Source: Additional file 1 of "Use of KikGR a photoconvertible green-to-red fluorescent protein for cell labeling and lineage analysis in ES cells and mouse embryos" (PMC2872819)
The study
The authors compare photomodulatable fluorescent proteins and make mouse ES cells and mice that express KikGR widely. KikGR fluoresces green until 405 nm light converts it to red, so chosen cells can be labelled and followed.

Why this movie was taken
To try labelling and time-lapse imaging in a live CAG::KikGR mouse embryo (early headfold stage at the start) in static culture on the microscope stage, suspended from its ectoplacental cone by a human eyelash. Two square regions in the mesoderm were photoconverted. The caption lists three sequences played one after another: bright field alone; red (converted KikGR) over bright field; red alone. The frame count might fit a fourth sequence; this is unsure. Fluorescence frames are 3D reconstructions of a 266 µm confocal stack (7 µm steps). One stack every 20 min, for 9 h 20 min; time restarts with each sequence. Anterior is top left. No scale bar is mentioned.

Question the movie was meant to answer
How does the embryo fare during on-stage culture and repeated laser imaging, and can the red-labelled cells be followed, and if so what do they do?

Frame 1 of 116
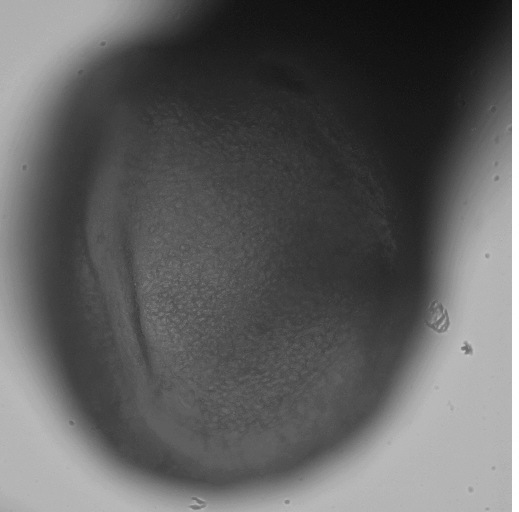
This is a living mouse embryo at the early headfold stage, when gastrulation is still delivering cells while the head and trunk begin to take shape. In rodents the embryo is a cup: ectoderm, including future neural plate, lines the inside, endoderm covers the outside, and mesoderm spreads between them. Mesoderm leaves the posterior primitive streak and migrates forward and sideways, supplying heart, head mesenchyme, somites and extraembryonic tissues. The optically dense tissue opposite the distal tip is probably the extraembryonic region leading to the ectoplacental cone, from which the embryo hangs.

CAG-driven KikGR is expressed widely, so converting two mesoderm squares marks cells by position. Whether those patches travel, spread or stay together will show how the mesoderm moves, provided that the embryo tolerates static culture and repeated scanning; dilution by synthesis of new green KikGR and division could also weaken the mark.

The embryo begins in apparently good condition: its outline is smooth, its wall continuous, and a fine cobblestone of cells covers its flank without obvious blebbing or collapse. The long furrow along the anterior side probably marks the rising headfold or neural groove. Bright field cannot show the converted cells, so their starting positions remain unknown here.

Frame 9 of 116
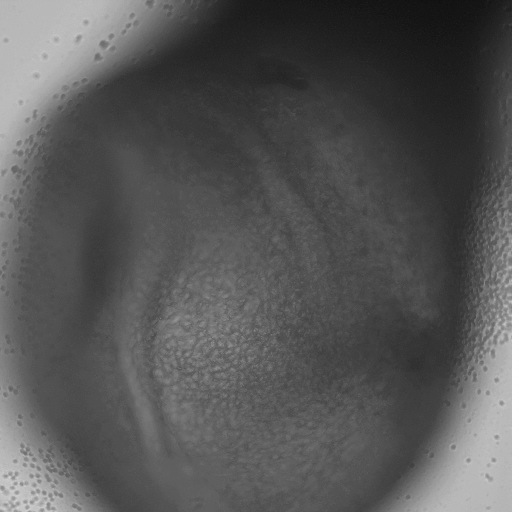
The embryo keeps growing and reshaping over about 2 h of static culture, if the whole recording spans the stated 9 h 20 min. Its flank broadens steadily and its distal tip passes out of the field, probably through cell proliferation plus fluid filling the amniotic and exocoelomic cavities, although sagging or rotation on the eyelash could add to the shift. The anterior furrow changes from a narrow slit into a curved ridge, with a broader hollow ahead of it, which fits a headfold that is rising. Paired ridges also emerge toward the extraembryonic border; these may be folds where the yolk sac or amnion joins the embryo, but bright field cannot identify the layer.

The surface cells look coarser and rounder, perhaps swelling or mild stress, or simply a new focal level. Small, uniform round cells gather outside the embryo from the second time point onward. They are probably maternal blood cells released from the ectoplacental cone, since the embryo's wall stays continuous; shed embryonic cells remain possible.

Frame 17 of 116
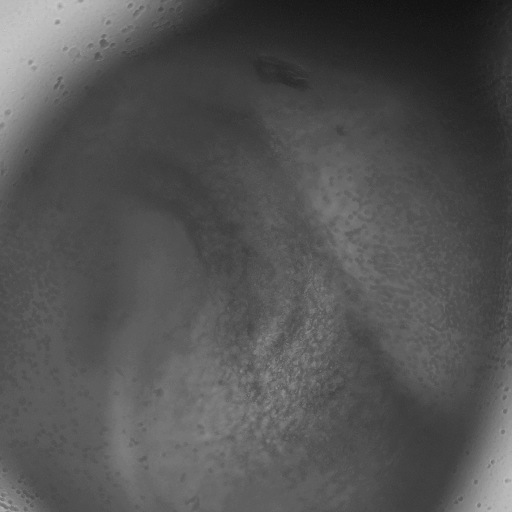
The extraembryonic part of the embryo is probably inflating between about 2 h and 4 h 10 min. A paler, thinner-walled compartment widens steadily on the posterior side, and its sharp oblique border advances distally. This fits a yolk sac stretched by fluid in the exocoelom, which in mouse embryos normally enlarges at this stage. The fine dark mottling of its wall could be yolk sac cells coming into focus, or loose cells lying on it; blood islands cannot be identified here.

The headfold region also seems to keep growing: a broad, smooth dome outlined by a curved groove emerges between the anterior ridge and the paired ridges. The anterior ridge stays recognisable beside the dome, with its proximal part merging into it, so both may belong to the same rising fold. The paired ridges bend around the dome and are carried distally into cobbled tissue, where a short pair remains visible, so they are probably folds being displaced beside the embryonic–extraembryonic boundary. Some rotation or sagging may contribute, as most of the embryo shifts distally.

The flanks expand across the loose cells nearby without visible rupture or collapse, so the embryo still tolerates culture, although normal patterning cannot be judged.

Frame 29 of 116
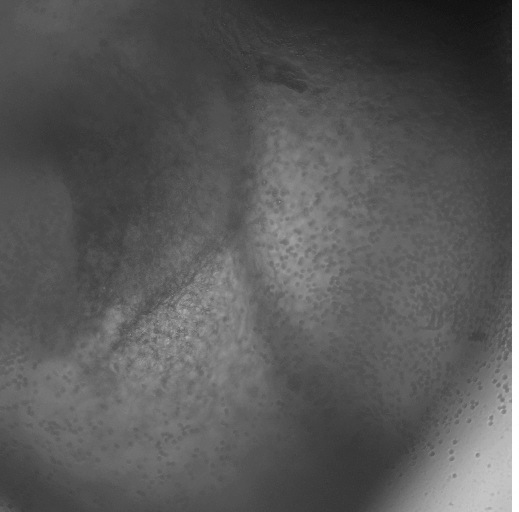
The embryo continues to enlarge and reshape between about 4 h 10 min and 7 h 10 min. The presumed yolk sac still swells: its pale compartment widens, and its proximal border with the embryo swings from roughly 30° oblique to nearly upright, consistent with continued exocoelomic filling. The headfold-like dome moves steadily anteriorly, and the anterior margin leaves the field. A dark mark near the proximal end, possibly the attachment, keeps its place and almost its orientation, so whole-field drift is unlikely. If that mark is part of the embryo, the neighbouring tissue is bending or sliding past it rather than the whole embryo turning about it as one rigid piece.

The paired ridges seem to draw together into one long cleft through cobbled tissue, reaching the yolk sac border. Tissue squeezed between the swelling sac and embryo could buckle this way. The sac's scattered round spots resemble the loose cells outside, so adhering cells seem likelier than blood islands.

No rupture or collapse is visible, so the embryo survives as a coherent tissue, but bright field cannot establish normal development.

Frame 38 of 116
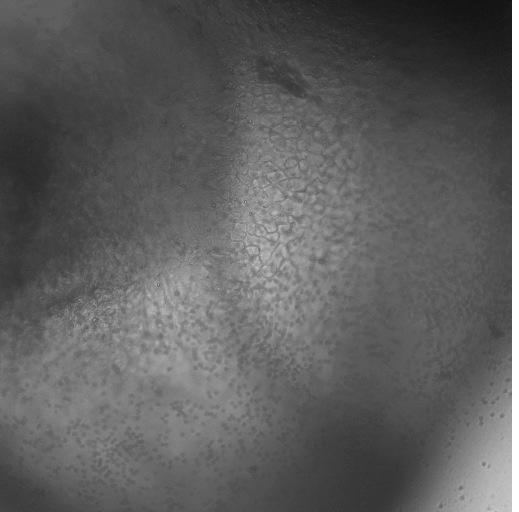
The presumed yolk sac keeps swelling, and its wall now resolves into a pavement of large polygonal cells. The outlines emerge gradually among the blurred spots, starting nearest the embryo. This is probably a thin surface epithelium, perhaps visceral endoderm, pushed into focus as the sac inflates; an early vascular plexus is less likely because the meshes look cell-sized. Some spots I called adhering cells may have been defocused cell corners or borders, although distinct round cells persist distally.

The seam between sac and embryo softens, and the cleft moves anteriorly and lies flatter. Streaked, elongated textures appear near their former junction, suggesting tissue under tension, while the headfold-like dome leaves the field. The dark mark stays nearly in place, which argues against simple drift, but turns by roughly 10° in the same sense as the cleft, so a little rotation may now contribute.

Every frame is a separate time point, and there are more of them than a 20 min interval over 9 h 20 min allows. If the total is right, the stacks were about 15 min apart and this interval lasts a little over 2 h; at 20 min, the culture would have lasted about 12 h 40 min. The visible epithelium remains continuous.

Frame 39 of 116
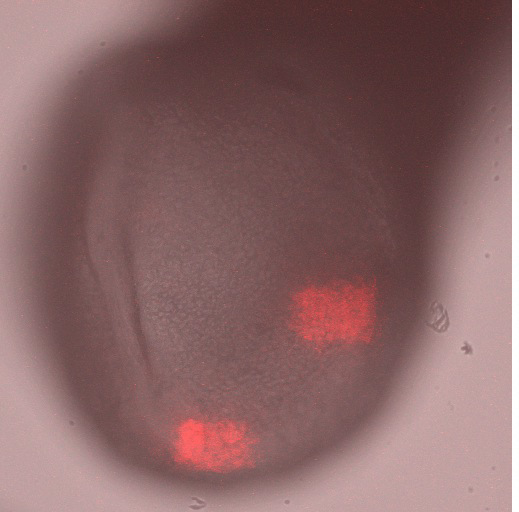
The movie has returned to time zero, so the swollen embryo is the compact headfold-stage embryo again, now with its converted KikGR cells visible. One group lies on the posterior flank, the other near the distal tip beside the end of the anterior furrow. In mouse fate maps, distal mesoderm near the node contributes largely to paraxial and axial tissue, while more proximal posterior mesoderm tends toward lateral and extraembryonic fates, so the two groups may behave differently.

Both still hold blocky shapes with some straight edges, so most cells have not yet dispersed. Dark mottling, clearest in the distal group, fits unevenly converted cells or gaps between loose mesenchymal cells. The distal group's brighter anterior part may be thicker tissue or more strongly converted. The intended target was mesoderm, but 405 nm light crosses the full wall, so overlying endoderm or ectoderm could also be marked. The faint surrounding haze is probably scattered light, not migration.

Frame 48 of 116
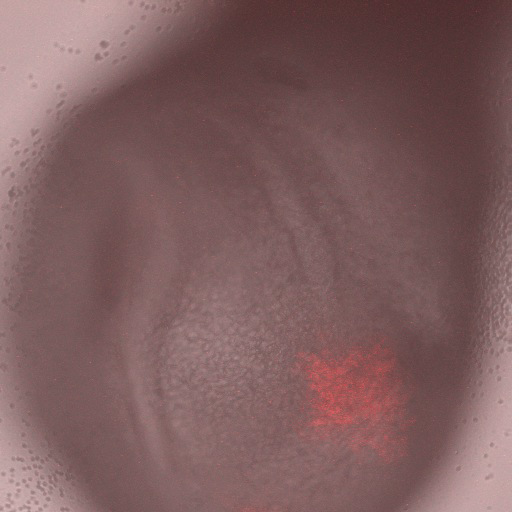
The converted KikGR cells are now being moved in two ways: the growing wall carries them, and they also loosen from one another. Over roughly 2 h 15 min, both groups and the end of the anterior furrow shift distally, and before it starts leaving the field the distal group travels about half as far again as the posterior one. Tissue farther from the proximal end thus moves farther, as expected when growth or sagging pushes the wall outward, so most of the displacement is probably passive rather than migration. The distal group becomes rounder before the tip carries it almost out of the field; leaving view does not mean these cells were lost.

The posterior group shows real rearrangement. Its straight edges fray within the first few time points, and it then lengthens mainly along the proximodistal axis, with a ragged tail growing from its distal-posterior corner. Ragged, fibrous margins and dark gaps fit mesenchymal cells extending processes and exchanging neighbours, although wall stretching would also elongate the patch. No cells clearly break away.

Its peak signal weakens by about a third while the summed signal falls much less, so the dimming comes mainly from spreading, with some bleaching or greater depth possible; the group stays coherent and trackable.

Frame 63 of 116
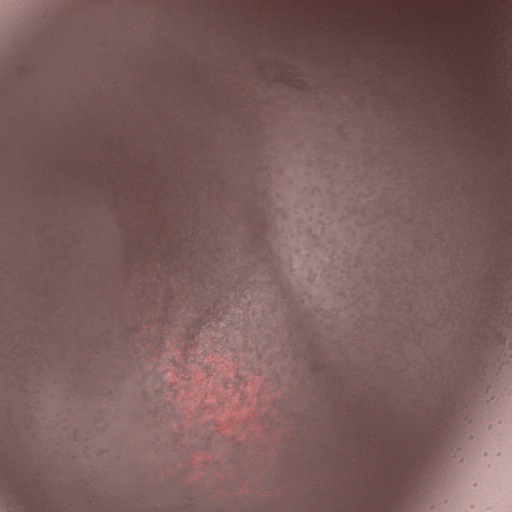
The swelling presumed yolk sac is probably swinging the embryo's flank around, carrying the converted KikGR cells with it. The posterior group first continues distally, then turns steadily anteriorly, while the sac border swings upright and the cleft and headfold-like dome shift the same way. Such shared movement points mainly to transport by tissue, with growth and rotation about the attachment still inseparable.

Within that carried tissue, the labelled cells also disperse. The patch becomes larger, paler and more broken: dark, cell-sized gaps open through it, fainter clusters trail distally, and a thin scatter reaches proximally and anteriorly beside the cleft. This fits mesenchymal cells moving apart and mixing with unlabelled neighbours, although stretching, or less uniform depth as the wall turns, could contribute. Some distal signal could instead be the other group re-entering view.

No KikGR label visibly crosses into the sac wall, so these cells show no extraembryonic contribution so far. They remain trackable as a population, but single cells cannot be followed reliably.

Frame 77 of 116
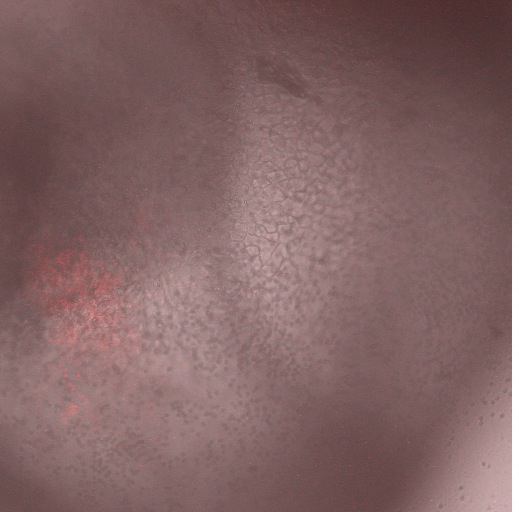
The growing embryo keeps carrying the converted KikGR cells anteriorly, now also proximally, but the cells also pass across the surface cleft. At first nearly all of the label lies distal to the cleft; by the end of this sequence, near 9 h 20 min, roughly two fifths lies on its proximal-anterior side. The labelled cells may be moving through the tissue relative to the fold, since mouse mesoderm of about this age has been seen to advance anteriorly together with its neighbours (PMC7695707). Alternatively, the crease may shift over cells that stay put as the fold deepens, which this movie cannot exclude.

Most of the journey is still shared: patch, cleft and sac border all shift anteriorly while the presumed attachment mark stays nearly put, and all almost stop over the last half hour or so. Transport by growing, turning tissue therefore remains the main explanation.

The main group stays mottled but compact. Early on, its mottling partly follows the cobbled surface cells, so some label may sit in that layer or be masked by it; the dimmer part beyond the cleft probably lies deeper. The distal scatter thins into a short string of bright clusters separated from the main group; these could be stragglers or remnants of the distal group. The sac's pavement of polygonal cells resolves again without visible KikGR label, so an extraembryonic contribution remains unsupported.

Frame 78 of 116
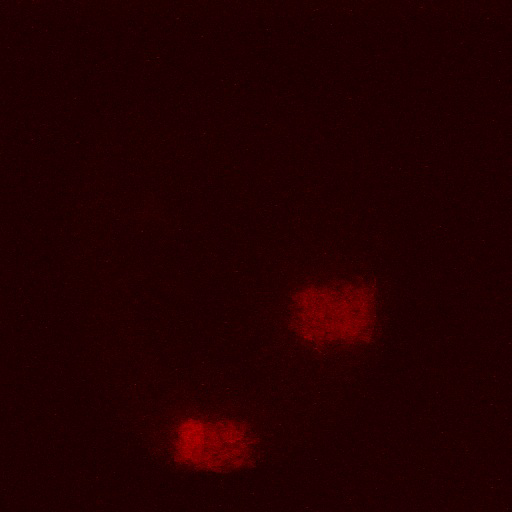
The embryo is back at time zero, at the early headfold stage, now showing converted KikGR alone. The cells just marked form two separate blocks, one on the posterior flank and one near the distal tip, with a gap of unmarked tissue between them. Neither block has detached clusters or a distal tail, so the scatter and bright clusters seen later arose during culture, through dispersal or tissue deformation, and were not stray conversion at the start.

The posterior group keeps one nearly straight, sharp edge, which fits cells that have hardly moved since the laser pulse, while its other margins are already slightly ragged. The distal group's brighter anterior band persists without the bright field, so it is a real difference in signal, probably overlapping or thicker tissue in the projected stack, or uneven conversion. The fine mottling suits packed mesenchyme, but individual cells and germ layers cannot be resolved. Without tissue landmarks, this sequence can help to separate migration from transport only by comparing the two groups with each other.

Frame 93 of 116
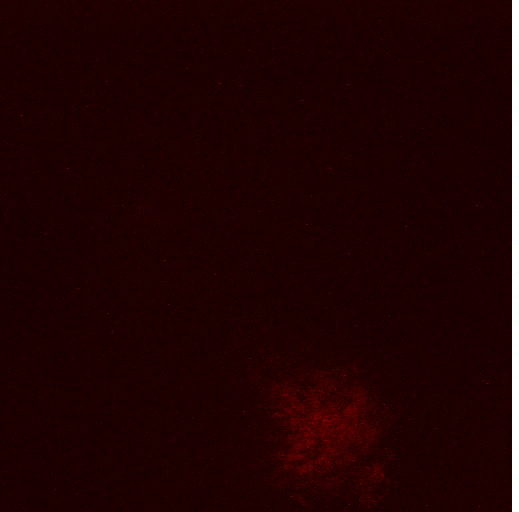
The labelled mesoderm loosens mainly where it lies, while the growing embryo carries it along. Over about the first 75 min, the distal KikGR group shifts clearly farther than the posterior one, as if the wall is pushed out from the proximal end. Yet the distance between their centres changes by only about 2%, while the posterior patch loses its straight edge and covers roughly a quarter to a third more area. Uniform stretching of the wall should also have widened that gap, so local dispersal with neighbour exchange is likelier, although curvature near the tip could hide some stretch.

The bulk distal shift then speeds up and the distal group leaves the field by roughly 2 h 30 min. By about 3 h 40 min the posterior group is slowing and turning anteriorly. Its bright core has grown by about half, and its area nearly doubles when the dim margin is included, with cell-sized gaps, a ragged distal-posterior tail and faint scatter anteriorly. Its peak falls by about 40% but its summed signal by only about 13%, so the dimming mostly reflects a fixed pool of converted protein spread thinner, with a smaller part for bleaching, depth or label passing out of view. The label remains coherent, but single cells cannot be traced.

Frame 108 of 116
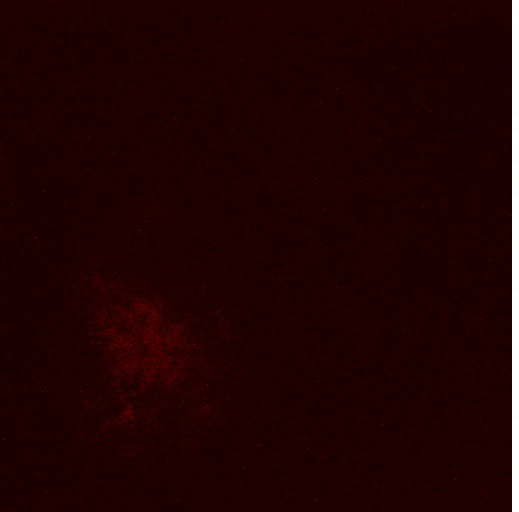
The growing embryo now mainly transports the labelled mesoderm rather than letting it spread much further. Between about 3 h 40 min and 7 h 20 min, the converted KikGR population travels anteriorly and then increasingly proximally, while its main body stays cohesive and mottled, roughly constant or slightly smaller in area. A faint fringe on its anterior-proximal side moves along with it without pulling far ahead, so the label alone does not call for directed migration. In the overlay, however, the patch closes on the cleft during this period, so some movement relative to the surface fold is added to the transport.

Local sorting continues at the distal end. Dark gaps already present there widen until small clusters lie apart from the main body. Because these clusters begin continuous with the posterior group, they are probably its stragglers, making my earlier suggestion of remnants of the distal group less likely. Uneven stretching or folding of the tissue could also split them off.

The summed signal falls by almost 30% although the main body no longer expands, so the fading now reflects loss of detectable label rather than spreading, probably through bleaching, greater depth or turnover of converted protein. The distal group has not visibly returned.

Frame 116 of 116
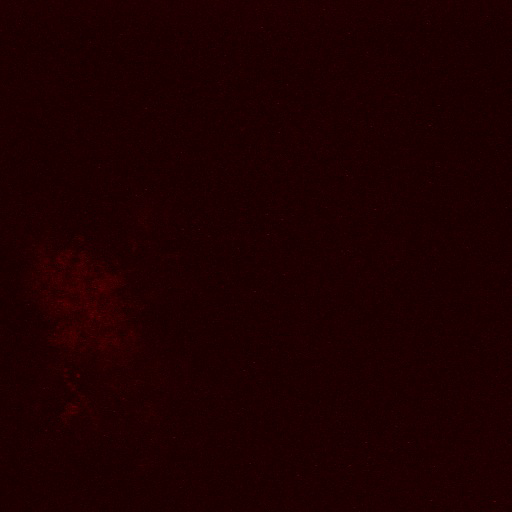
The labelled mesoderm is carried anteriorly and proximally for a little over another hour, then almost stops by the end near 9 h 20 min. The main KikGR patch stays cohesive, and the same slowing of patch, cleft and sac border in the earlier overlay points to the whole tissue coming to rest, perhaps as growth slows or the embryo settles against a support. Compared with that overlay, the share of label beyond the cleft rises over this interval from about a tenth to roughly two fifths, so the cells, the fold or both are still shifting relative to each other.

The distal stragglers do not fully follow. They move anteriorly but hardly proximally, so the gap to the main patch widens, and within it a few small, bright spots emerge as a string. These could be single cells rounding up or lying nearer the surface; dying cells or fragments are also possible. A thin strand beside them at the end may be a stretched cell or process. Tissue shear could separate them without active migration.

The converted label, at about half its starting summed signal, is dim but still traceable as a population rather than cell by cell. The cohesive, mottled patch gives no sign of wholesale loss of marked cells, but the dimming could hide smaller losses, and the label cannot show fate or normal development.

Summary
The mouse embryo is a growing cup whose mesoderm spreads between ectoderm and endoderm, so a KikGR mark records both cell rearrangement and transport by tissue. Times here assume that the 39 distinct time points span the stated 9 h 20 min; at the stated 20 min interval they would span about 12 h 40 min. At time zero, the converted cells form two compact blocks, on the posterior flank and near the distal tip. Over about 75 min both shift distally, the distal block farther, while the gap between them hardly changes and the posterior block frays and broadens; by about 2 h 30 min the distal group has left the field. By about 3 h 40 min the posterior patch's core has grown by about half (nearly double with its dim margin), dimmed and begun turning anteriorly. It then travels anteriorly and proximally with little further spreading, leaves distal stragglers, passes partly across a surface cleft, and nearly stops by the end. Meanwhile the embryo enlarges, its headfold-like dome moves anteriorly, and a presumed yolk sac swells, probably by fluid filling the exocoelom. Patch, cleft and sac border share most of the movement, pointing mainly to transport by growing, bending tissue; a nearly fixed proximal mark makes whole-field drift unlikely.

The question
The movie answers this partly. The embryo survives as continuous, enlarging tissue without visible rupture or collapse (frames 1–38), but normal patterning cannot be judged. Without an unscanned control any laser damage or slowing remains unknown; in younger embryos, 10 h of light-sheet illumination disturbed development although 3 h did not (PMC3704669). The posterior KikGR-labelled cells can be followed as a population to the end, though not singly, at about half the starting summed signal (frames 39–77 and 78–116). They loosen locally, probably mixing with unlabelled neighbours, and are then carried anteriorly. Late crossing of the cleft leaves room for migration, which is not shown directly. The distal group is lost from view by about 2 h 30 min (frames 78–93), so its behaviour stays unanswered. Fate and germ layer are unresolved. The file holds three sequences, with no fourth.

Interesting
1. The posterior patch spreads mostly before about 3 h 40 min, then keeps a nearly constant area. Mesoderm may switch from dispersing to condensing, perhaps towards lateral plate or somites. Low confidence: changing wall angle or culture stress could mimic this. Nuclear-labelled cells tracked by light-sheet microscopy, then stained for Tbx6 and Foxf1, would test it.

2. A cleft forms where paired ridges meet the swelling sac, and the label beyond it rises from almost none to roughly two fifths. Mesoderm may slide beneath a buckling surface, or the crease may roll over the cells. The crossing is fairly secure; its cause and layers are not. Mouse mesoderm has been reported to advance with its neighbours (PMC7695707) or as uncoordinated individuals (PMC3704669). Membrane-labelled sections, and draining the exocoelom, would show which layer moves and whether pressure is needed.

3. Distal stragglers separate, with small bright spots appearing between them and the main patch late on. They could be migrating cells, cells sheared away or dying cells. Separation is fairly secure; its cause is not. Faster imaging with a caspase reporter, alongside unconverted and unscanned controls, would distinguish these.

